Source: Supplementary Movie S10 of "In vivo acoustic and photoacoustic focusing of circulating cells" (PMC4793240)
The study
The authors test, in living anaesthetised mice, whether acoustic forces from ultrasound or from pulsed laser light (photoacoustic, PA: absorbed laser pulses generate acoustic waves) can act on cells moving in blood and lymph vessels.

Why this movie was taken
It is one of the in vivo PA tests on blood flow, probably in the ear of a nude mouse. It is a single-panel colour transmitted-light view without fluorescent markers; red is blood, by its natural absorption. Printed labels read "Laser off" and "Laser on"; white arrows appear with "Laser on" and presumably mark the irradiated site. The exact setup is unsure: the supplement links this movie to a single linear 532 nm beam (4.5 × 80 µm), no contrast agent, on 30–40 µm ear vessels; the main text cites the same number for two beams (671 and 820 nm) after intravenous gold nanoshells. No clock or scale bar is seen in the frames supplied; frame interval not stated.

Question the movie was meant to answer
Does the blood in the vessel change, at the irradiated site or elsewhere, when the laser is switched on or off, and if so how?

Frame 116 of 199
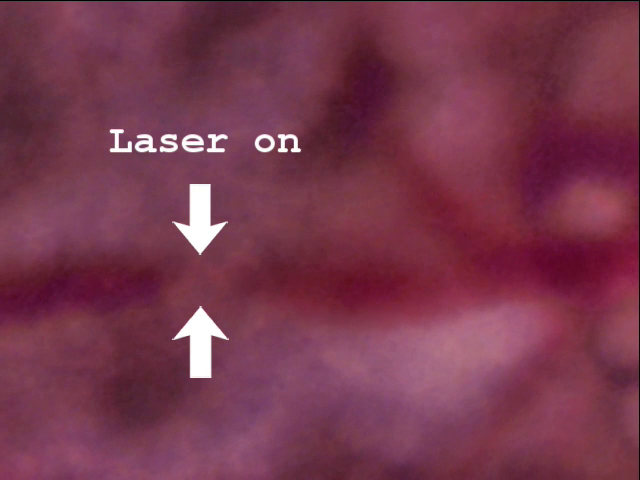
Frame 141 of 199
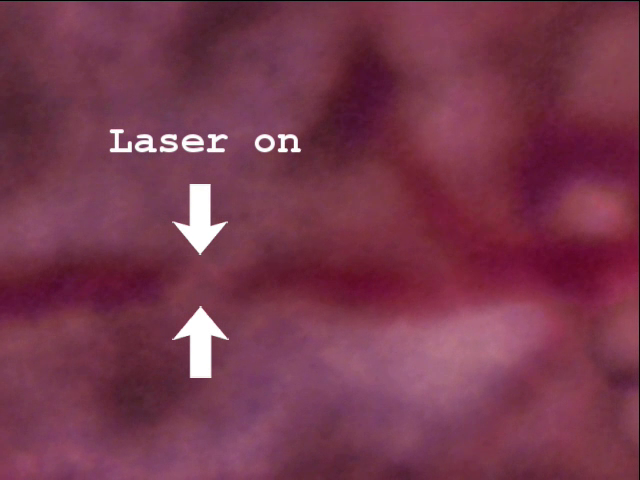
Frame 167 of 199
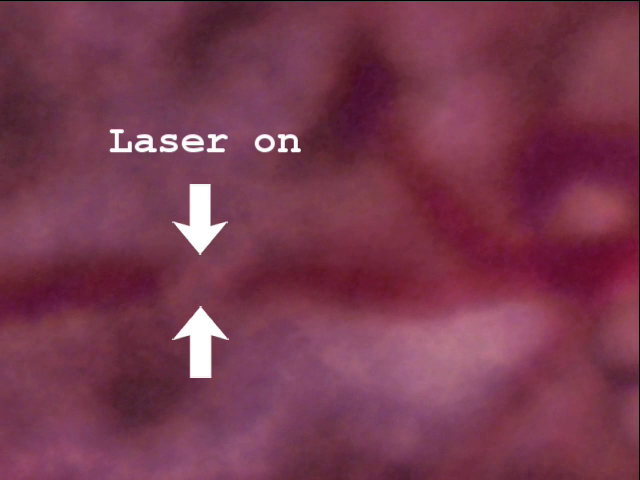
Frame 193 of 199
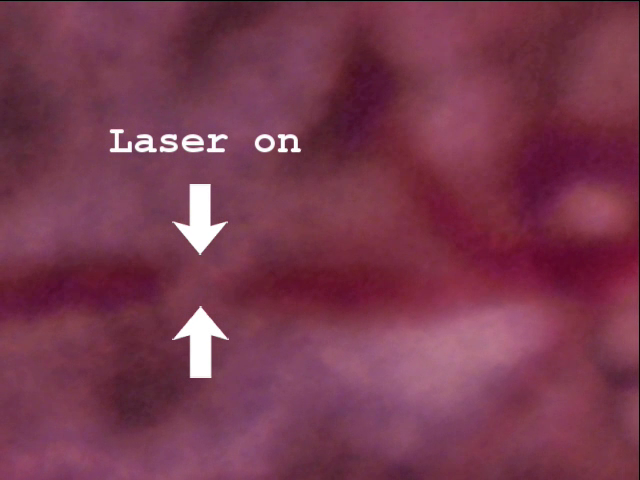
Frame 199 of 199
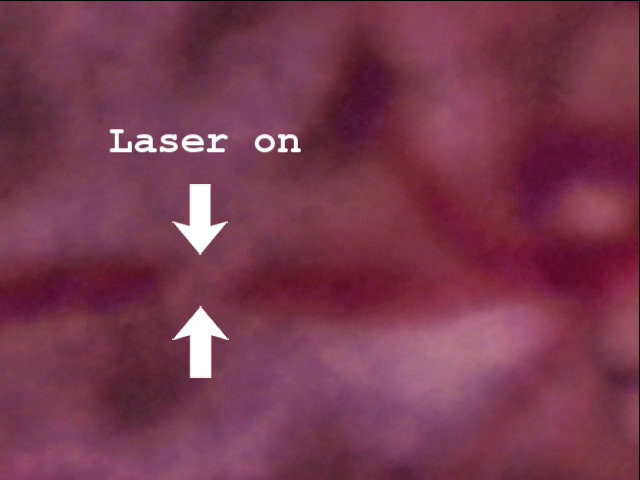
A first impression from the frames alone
One flank of the blood column retreats and returns while the gap stays fixed. Seen: at about frames 121-131 one flank withdraws, leaving a curved strand. It stays narrow to about frame 181, then regains its flank in about ten frames, with the laser label on throughout. The other flank and surrounding tissue hold position. Inference: the lumen may be partly filled with plasma, with red cells streaming or settling along one wall, or part of the wall may contract and relax. A reversible change beside a constant gap suggests the two have different causes. A one-sided change is less typical of the ring-like contraction expected of encircling smooth muscle.

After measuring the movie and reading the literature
Pale strip beside blood column suddenly washes out
In one mouse ear vessel, one side of the blood column next to a laser-marked gap turned pale for about 55 movie frames and then refilled as a pale slug followed by dark blood swept away from the gap, which suggests that the blood contents moved rather than the vessel wall.

In the one vessel of Movie S10, the blood column right of the laser-marked gap loses and regains its lower flank once. The edge retreats 11-13 px between frames 113-124 and 166-181 and is back by 189-199, with about 1 px scatter. The upper edge is steadier but not fixed (up to about 5 px). Four tissue patches, including the pale tissue, shift at most 0.2 px, so the refuting test the first reader proposed does not refute it. Gap brightness stays nearly level. The file repeats its images, so there are 101 distinct frames, and most of the return takes two or three of them.

The return is a travelling event. Between frames 181 and 189 a dark front appears near the gap and then further right, with a pale slug ahead of it, out through the junction. A moving-front score reaches 37.7 against a movie median of 0.92 and a 95th percentile of 3.2. The simplest reading is that a cell-poor layer in an open lumen was swept out by red-cell-rich blood, which favours the reader's plasma option over wall contraction. The same test found no front in the withdrawal, so how the strip formed remains open and a contracting wall is not excluded. That the pale fluid is plasma, and the source of the new cells, are inferred: nothing was seen crossing the gap.

A direct laser cause is unlikely but untested. In Movie S9, labelled 'Laser off', pale changes travel along another vessel with still tissue. One-sided paling there is only a partial match: clear at 2 of 5 positions in one event and 4 of 5 in another, with brightening just outside the vessel too. S7 and S8 give no match. In S10 the flank also stepped at about frame 55 and the gap was opening before the label changed at 64; labels do not record the laser.

The paper reports laser stopping of blood in Fig. 5a and one-sided displacement under ultrasound in Fig. 4b; I found no report of this episode in the passages, Figs 1 and 3-6, or supplement. Uneven cell-poor zones near junctions and constrictions are known from microchannels and simulations. This is one further case of known microvascular behaviour. Its practical point is modest: a steady-looking gap coexisted with moving blood beside it, so a still image does not establish stopped flow in the whole segment.

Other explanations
1. One-sided wall contraction and relaxation (about 0.18). For: smooth edge, reversible, withdrawal shows no travelling front, and a relaxing wall could have let the surge in. Against: tissue still (<=0.2 px); return leaves the segment as a pale-dark pair. The wall itself is not visible.
2. Red-cell settling or stasis (about 0.07). For: slow paling before frame 181. Against: withdrawal in about 10 file frames, return mostly in 4; gravity direction unknown.
3. Photoacoustic force on the flank (about 0.06). Against: label and gap constant; flank step before the label; travelling pale changes under 'Laser off' in S9. Labels are not a laser record, so not excluded.
4. Drift, focus, compression or codec (about 0.04). Against: registration, no cut or refresh at the steps, coherent travel over 300 px.

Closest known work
Nearest: PMC4793240 (opened), Fig. 4a,b: one-sided or flanking cell-poor zones in mouse ear vessels. Same: red cells leave one side of an open vessel. Differs: driven by ultrasound and held while on; what is left as new is a single leave-and-return episode with a travelling wash-out while the PA label and gap do not change.
PMC4913314 (opened, passages): simulated stenosed microvessels; uneven cell-free layer and large cell-driven flow fluctuations. Differs: computed, partial blockage.
PMC4065105 (opened, passages): haematocrit skewed to one side after bifurcations in microchannels. Differs: in vitro, time-averaged.
PMC4735796 (opened, passages): simulated cell-free region at a converging bifurcation. Differs: no surge, no gap.
Kim et al. 2007 on temporal and spatial variation of cell-free layer width in arterioles: probably closer for the time variation, but seen only in a reference list, not read.

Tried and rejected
Tissue drift or defocus; cut or refresh artefact; travelling front in the withdrawal, not found; continuous velocity from texture, no usable peak; lagged site correlations, inconclusive outside the surge; tracing cells through the gap, nothing inside it. My earlier statement that S9 repeats the one-sided event was too strong: it is mixed and tissue next to it also brightens. S9's abrupt change at frame 333 excluded as a probable cut (frame difference 7.11 against at most 2.58 elsewhere). That gap and flank have different causes is not shown; only their timing differs.

